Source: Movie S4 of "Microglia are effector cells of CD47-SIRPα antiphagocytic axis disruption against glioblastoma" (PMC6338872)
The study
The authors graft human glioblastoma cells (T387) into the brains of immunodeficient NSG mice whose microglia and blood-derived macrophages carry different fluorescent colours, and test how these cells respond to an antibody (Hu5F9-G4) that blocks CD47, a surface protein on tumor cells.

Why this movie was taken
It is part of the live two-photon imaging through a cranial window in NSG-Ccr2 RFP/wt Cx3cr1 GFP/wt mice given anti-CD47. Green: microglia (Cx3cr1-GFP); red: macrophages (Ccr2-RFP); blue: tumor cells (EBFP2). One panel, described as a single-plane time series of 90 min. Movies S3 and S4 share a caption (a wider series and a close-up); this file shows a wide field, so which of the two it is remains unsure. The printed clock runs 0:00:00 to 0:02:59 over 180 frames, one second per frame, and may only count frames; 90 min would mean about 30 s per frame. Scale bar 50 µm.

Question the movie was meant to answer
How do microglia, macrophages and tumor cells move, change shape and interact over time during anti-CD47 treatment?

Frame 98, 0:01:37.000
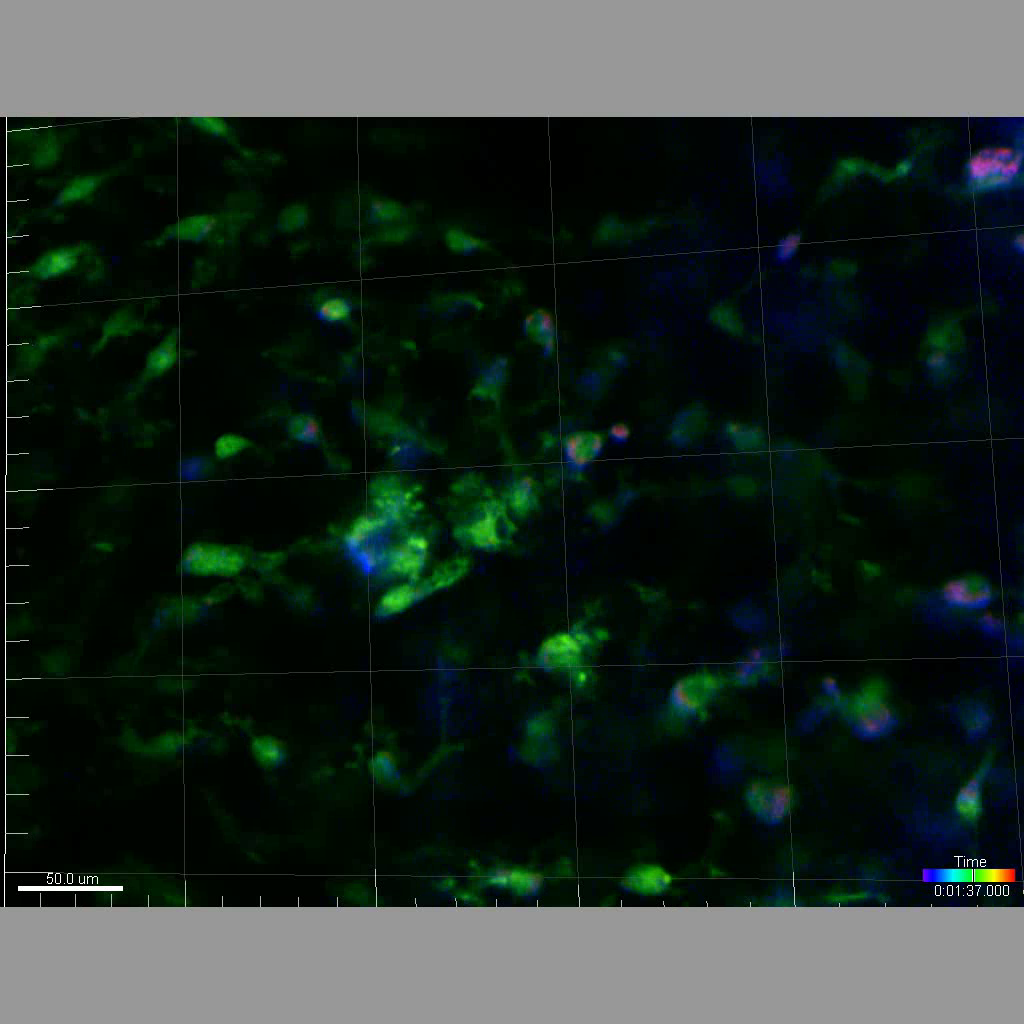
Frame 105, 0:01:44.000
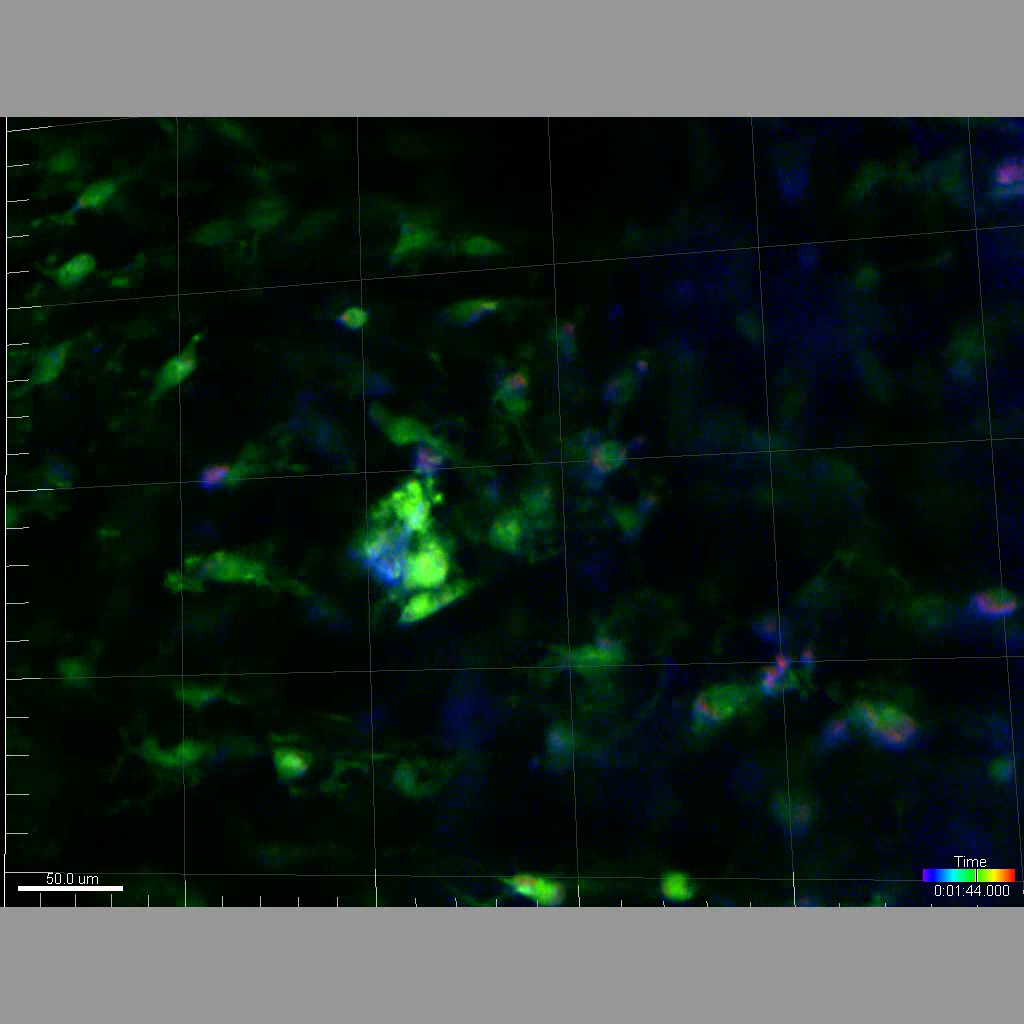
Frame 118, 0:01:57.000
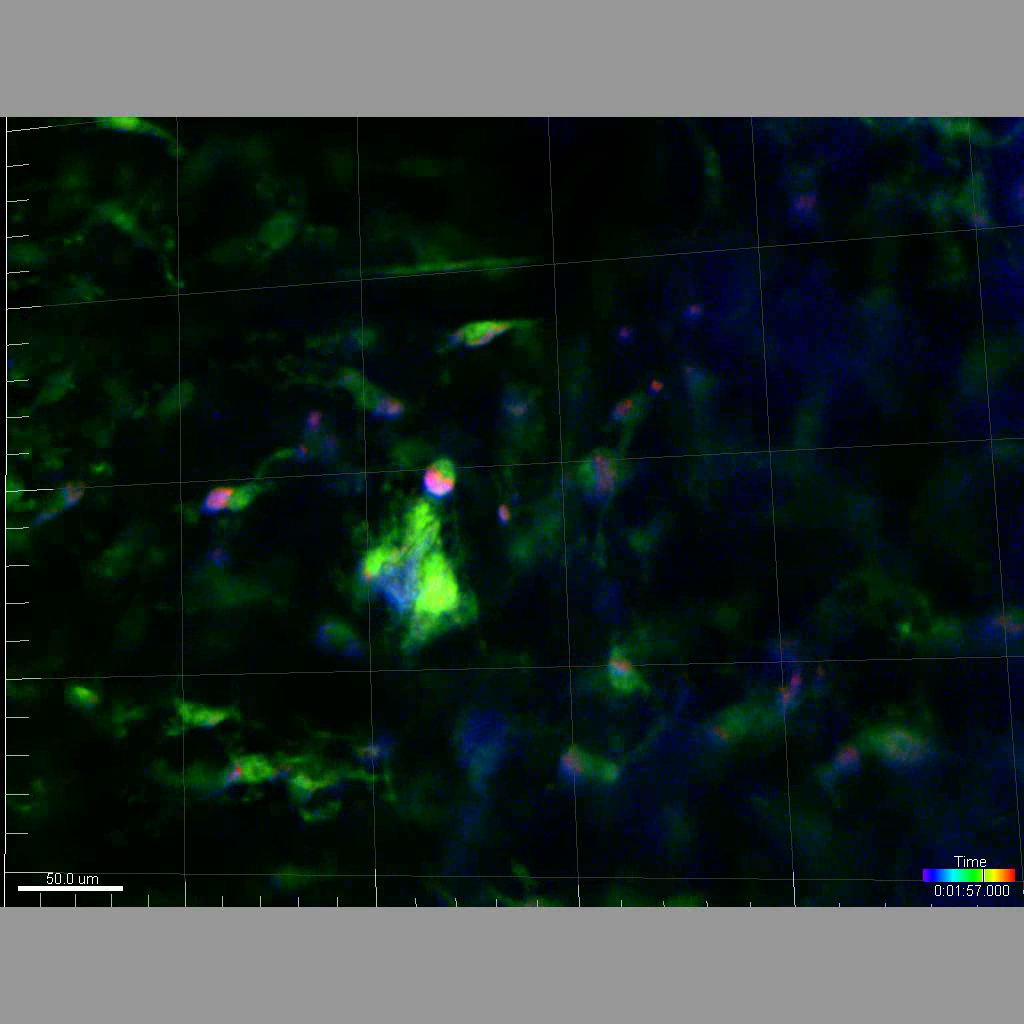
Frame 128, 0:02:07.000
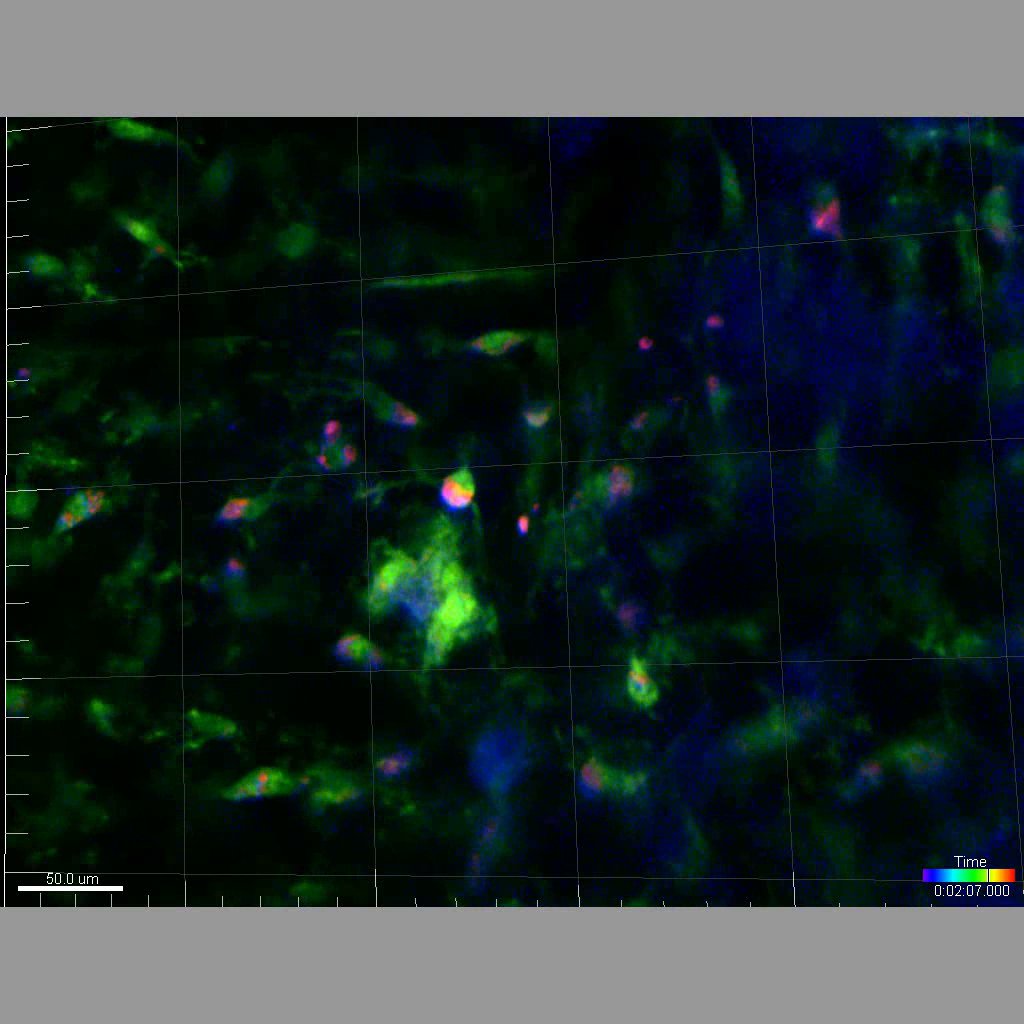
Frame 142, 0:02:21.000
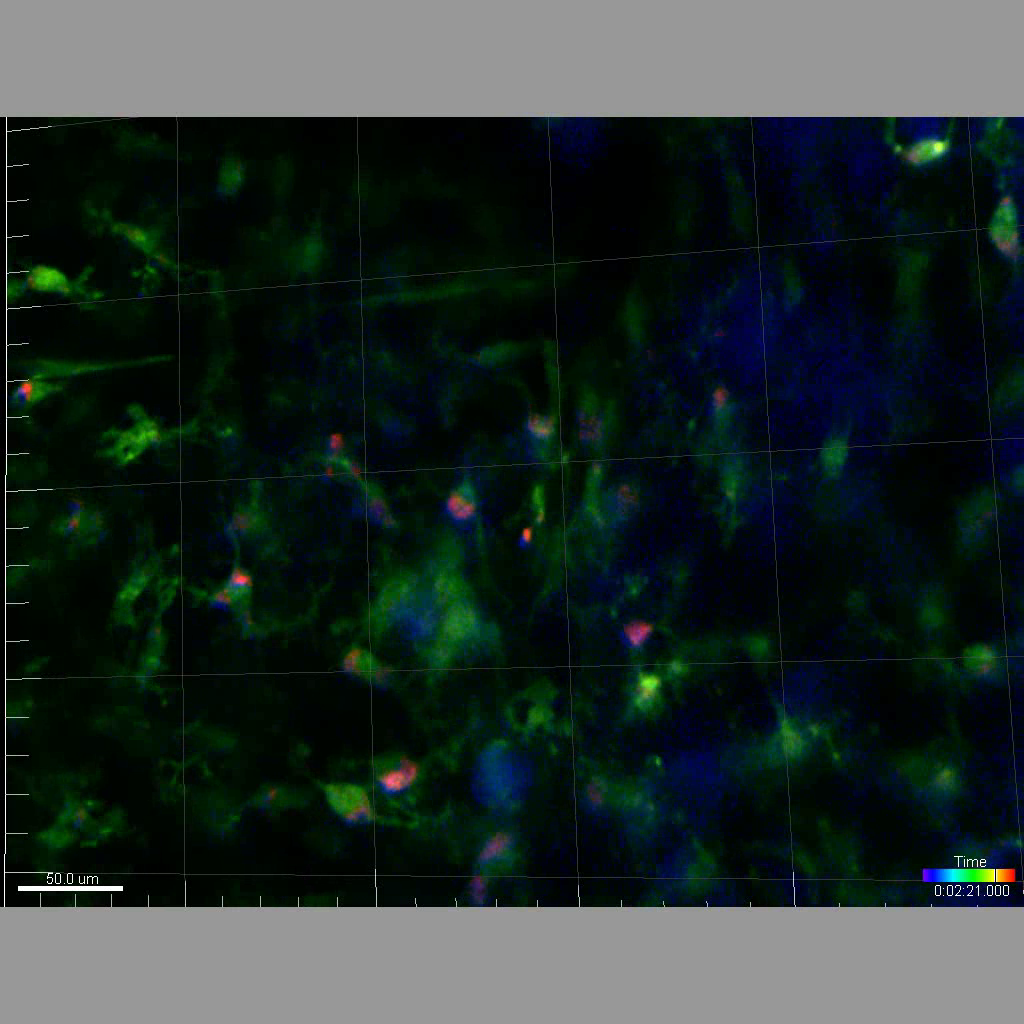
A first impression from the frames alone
An isolated EBFP2 patch sits inside a nest of the brightest GFP phagocytes in the field, with little RFP. Seen: several GFP bodies pack around one EBFP2 patch where surrounding EBFP2 is sparse, while RFP is mostly confined to a sphere at the tip and small edges. GFP here is much brighter than in most neighbouring cells. Inference: resident microglia, more than Ccr2-RFP macrophages, may be containing or consuming an infiltrating tumor satellite at the margin. This would fit a microglia-led response to CD47 blockade, but no uptake is seen and there is no control. High GFP could also come from stacked cells.

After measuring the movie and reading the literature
Bright microglia-like cells crowd one blue patch
In one mouse brain tumor treated with anti-CD47, several very bright green, microglia-like cells lie around one blue patch that is probably tumor, but the focal plane moves through the group, so the movie cannot show whether they contain it, eat it or simply lie beside it.

First, what cannot be said: nothing here tests cause. There is no lineage stain, death label, depth stack or matched untreated count, and the evidence is one nest in one animal.

Phagocytes do form the striking group the first reader saw. At frames 104-128 one connected GFP mass of about 1,700-2,400 µm², made of several bodies, is 4.6 to 11 times larger than any other GFP object in the frame. It has the highest mean brightness in 6 of 11 sampled frames between 98 and 140; in the other five another cell equals or beats it. It lies against one strong blue patch of about 290-430 µm². The collar is partial: 39-66% of the surrounding shell at a fixed green threshold, 54-82% at a field-relative one. In this movie such a collar is unusual: of 135 blue patch-frames only 13 reach 40% cover, and 6 of those are this nest.

Red is not absent. The bright RFP is the sphere at the tip and small neighbours, but the green bodies carry red that mostly scales with green, with a local excess. GFP-high with little RFP matches the authors' gate for microglia, yet monocyte-derived cells that lost RFP are not excluded.

The focal plane changes through the file, and green and blue in the nest rise and fade together, so neither assembly of the nest nor loss of the patch can be claimed. Against a pure focus account, some of the change is sideways drift. Blue and bright green overlap in up to 27% of blue pixels at frames 104-120, which uptake or mere overlay could give.

The patch may not be live tumor. It is angular with a straight arm; second-harmonic or surgical material is a real rival given the lasers and the needle-opened dura (the optics are established knowledge).

Other movies give mixed support. The second anti-CD47 movie has GFP masses with blue (19 of 123 patch-frames). The untreated one has single wrapped blue bodies but no nest in its tiny field (2 of 34), and the contralateral one reaches the cut in 3 of 16. These are not drug comparisons.

The source paper already argues for microglial uptake under anti-CD47 by flow, and its Fig. 5B shows a GFP mass curved around a blue patch. Microglia-like cells ringing clustered astrocytoma cells are known in vitro. What is left as new is one instance of several bright cells sharing a patch.

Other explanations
Not all are exclusive.
1. The blue patch is second-harmonic, autofluorescent or surgical/needle-track material with a foreign-body-like response (about 20%). For: angular with a straight arm, among the strongest blue in the field; lasers at 810/920 nm and dura opened with a needle; that second harmonic falls at 405/460 nm is established optics, but the filters are not given in the Methods read. Against: a tumor cell can have a straight process, and the round blue body below also has a tail. Not separable.
2. Monocyte-derived cells that lost RFP (about 15%). For: red excess over matched GFP outside, red sphere touching the tip. Against: red mostly scales with GFP.
3. Brightness due to stacking or best focus (about 30%). For: brightness follows focus, and 5 of 11 sampled frames have an equal or brighter rival. Against: separate bodies resolved at frames 104-120.
4. CD47-blockade-driven containment or uptake (about 12%). For: flow data for the population; 20-27% of blue pixels overlap GFP>150 at frames 104, 112, 116 and 120, which uptake or overlay could give. Against: overlap is 0-11% in the other sampled frames, cover is partial, no step of uptake is resolved, n=1, and single blue bodies are wrapped by GFP in untreated sm05.
5. Red in the nest is GFP bleed-through (about 70%); this affects only the RFP wording.

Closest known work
Nearest: PMC6338872 (source, opened). Same mice and drug; Fig. 5B is a GFP mass around one blue patch. Left as new: only that several bright cells share one patch, in one instance.
PMC12420377 (opened): BV2 microglia, not RAW264.7 macrophages, make astrocytoma cells cluster, with tumor cells in the core and BV2 around them, and limit their growth. Same geometry, but in vitro cell lines and no CD47 antibody; its survival gain in mice was absent in immunocompromised hosts, which weakens its use for NSG mice.
PMC5124743 (opened): zebrafish microglia contact U87/U251 glioblastoma cells without engulfing them; contact is not proof of uptake.
PMC6323850 (opened): intravital CX3CR1-GFP imaging of melanoma brain metastasis; strongest activation in foci, and Iba1+ cells around apoptotic neurons.
PMC4836698, PMC5355332 (listing only): anti-CD47 and macrophage phagocytosis of glioblastoma; not opened.

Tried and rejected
- Pure z-stack reading: not adopted, since correlation decays unevenly and the image returns around frame 170; the focal plane moves either way.
- First brightness ranking and red/green table included the on-screen time bar; redone with it masked.
- Blue loss as clearance: rejected, because green fades at the same time. From frame 124 the unmasked blue maximum sits on the tip sphere, so only area is used there, and late areas may include its blue edge.
- The collar count across movies was kept as a description only: thresholds are movie-relative, sm05 is a 192x168 field at an assumed 0.58 µm/px, sm03 and sm06 scales are read roughly, and the same object recurs across frames.
- Corrected from the earlier version: nest area at frame 108 is smaller than first stated (7,199 px), and 'five or more times larger' is now 4.6 to 11 times.

